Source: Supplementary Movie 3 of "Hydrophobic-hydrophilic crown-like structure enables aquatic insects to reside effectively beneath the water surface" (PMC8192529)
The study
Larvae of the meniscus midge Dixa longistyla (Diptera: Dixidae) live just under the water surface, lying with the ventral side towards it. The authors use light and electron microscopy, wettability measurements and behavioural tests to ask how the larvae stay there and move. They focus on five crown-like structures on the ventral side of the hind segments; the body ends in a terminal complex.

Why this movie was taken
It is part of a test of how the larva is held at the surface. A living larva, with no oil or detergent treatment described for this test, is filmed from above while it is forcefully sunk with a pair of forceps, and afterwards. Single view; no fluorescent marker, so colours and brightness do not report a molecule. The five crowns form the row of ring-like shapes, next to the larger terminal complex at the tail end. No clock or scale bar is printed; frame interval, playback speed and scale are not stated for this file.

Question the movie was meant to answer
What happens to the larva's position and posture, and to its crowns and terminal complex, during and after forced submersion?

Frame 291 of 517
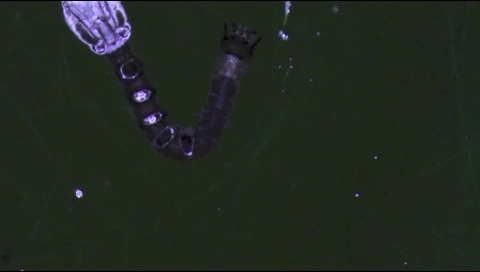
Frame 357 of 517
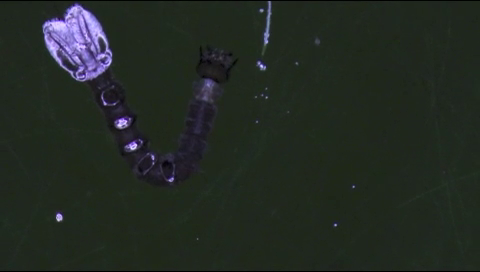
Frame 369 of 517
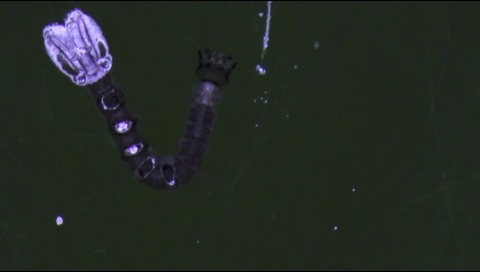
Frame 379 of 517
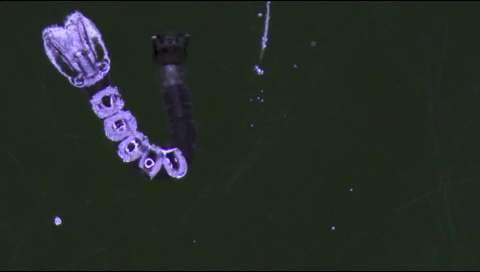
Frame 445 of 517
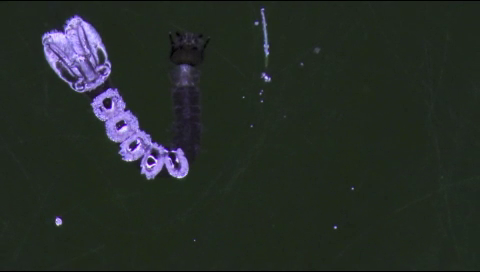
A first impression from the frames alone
Crowns regain the surface as a fast tail-to-head cascade just after a head swing. Seen: after a long stable wait with only thin rims or glints, all five crowns become broad fringed rings within about eight frames, tail first. The head end swings toward the tail one frame before the first crown changes. Inference: the wet crown is metastable; flexion ruptures the first film, and each new meniscus lifts the next crown to the surface, like a capillary zipper. A posterior-to-anterior muscle wave or a crown-by-crown active opening is the alternative. The background gives no order or trigger for reattachment.

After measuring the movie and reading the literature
Midge larva's crowns re-grip water surface tail-first
In one filmed recovery, a midge larva pushed under water hung by its tail and then, as its head swept sideways, its five belly crowns re-gripped the water surface in a quick stepwise run starting at the tail; whether one crown pulls in the next is untested.

The tests that would settle cause, repeated recoveries and an immobile larva held by the tail, are not in these files. What follows is one event in one larva.

A Dixa larva normally lies belly-up against the water surface, held by five hairy crowns. Here it was pushed under. Its terminal complex regained the surface at frames 221-222, and it then hung with its crowns dark except for rims and glints. Crown brightness was flat from 286 to 368.

Recovery was abrupt and ordered. The crown beside the tail opened at 371-372, the second was half-open from 371 and full at 375, the third partly open at 375 and full at 377; the last two switched together between 376 and 377. No cut lies inside this run. The tail-to-head cascade is real, but separate steps are resolved for three of five crowns.

The head swing is real too. Relative to the tail the head never exceeded 2 px per frame in the wait, then moved 3.5, 12.6 and 17.9 px at 370, 371 and 372. It leads the first crown by one frame and mostly coincides with it. The tail and a floating filament had begun to shift together at 367, so an outside disturbance may share the trigger, although drifts at 293-319 opened nothing.

The evidence on mechanism is split. For a capillary relay, a shiny link joins crowns 1 and 2 four frames before crown 2 is full, and another joins crowns 2 and 3 two frames before crown 3 is full; crown 3 hardly moves until then. I infer meniscus or air film; splaying hairs or frame blending could contribute. Against it, the other two gaps show no early link, and crowns 4 and 5 shift by about 4 and 7 px relative to the tail before they open, as expected if bending lifts them. In Movie 7 one crown is held without its neighbour. Movie 6 shows a clamped larva losing the surface in steps, tail first, but that is the reverse process. No other opened movie repeats the recovery.

The paper says the terminal complex re-attaches first and posture returns once the crowns do. Its Fig. 4a shows this very event, with only the first crown marked at 7.0 s and all five at 7.5 s, without comment on order, trigger or links. The nearest other work opened describes mosquito siphon lobes pulled open by surface tension. What is left as new is the stepwise spread along a row, possibly by capillary links at two steps.

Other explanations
1. Geometric hinge: the tail is pinned, body flexion lifts the crowns, and each meets the surface in order of depth without coupling. About 30%. For: crowns 4-5 shift before opening; tail-first order follows automatically. Against: rims 2 and 3 hardly move before their links appear; crown 2 halts half-open. Depth cannot be measured from above.

2. Active tail-to-head muscle wave or active crown opening. About 17%. For: living larva, head swing, body bending during the cascade. Against: the bending is largest at the headmost crown while opening starts at the tail; no travelling wave is resolved. Not excluded.

3. Outside flow or surface shift as the trigger. Low as sole cause, possible as co-trigger. For: tail and filament move together from 367, before the head swing. Against: drifts at 293-319 opened nothing. Concerns the trigger, not the order.

4. Lighting or editing artefact. Under 3% for the order: the change persists, no cut, and Fig. 4a shows the same states.

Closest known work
PMC8192529 (source; opened): same event pictured, terminal complex first, crown 1 alone at 7.0 s. Left over: the order of crowns 2 and 3, the halts, two early links, head-swing timing.
PMC5316934 (opened; nearest other paper): Aedes togoi siphon lobes are folded under water and pulled open by surface tension on touching the surface, filmed at 2000 fps (slit at 26 ms, open at 104 ms). Same: water-repelling flaps opened by surface contact. Differs: one organ round one opening, not a row of body segments opening in series.
PMC8874901 (not opened; abstract opening only): air capillary bridges under water de-wet and lift objects. Same: air bridging. Differs: robotic tool.
Other hits (not opened): no serial re-attachment in titles or abstract openings.

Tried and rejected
- Relay through all five crowns: links lead in only 2 of 4 gaps, and crowns 4-5 shift before opening.
- 'One by one for all five': crowns 4 and 5 share one frame interval.
- A faint line reaching crown 5 at frame 376: the mix fit gives 0.91 of 375 plus 0.10 of 377, as blending or compression would; not used.
- A second recovery in the main movie: the forceps pushes at 94-172 show crowns shiny whenever visible.
- Movie 4 as a repeat: part of one crown, with a cut at frame 363.
- Movies 1 and 5: no sinking and recovery in sampled frames.
- Movie 7: a held crown without capture of its neighbour counts against automatic spread; larva clamped, neighbour's condition unknown.

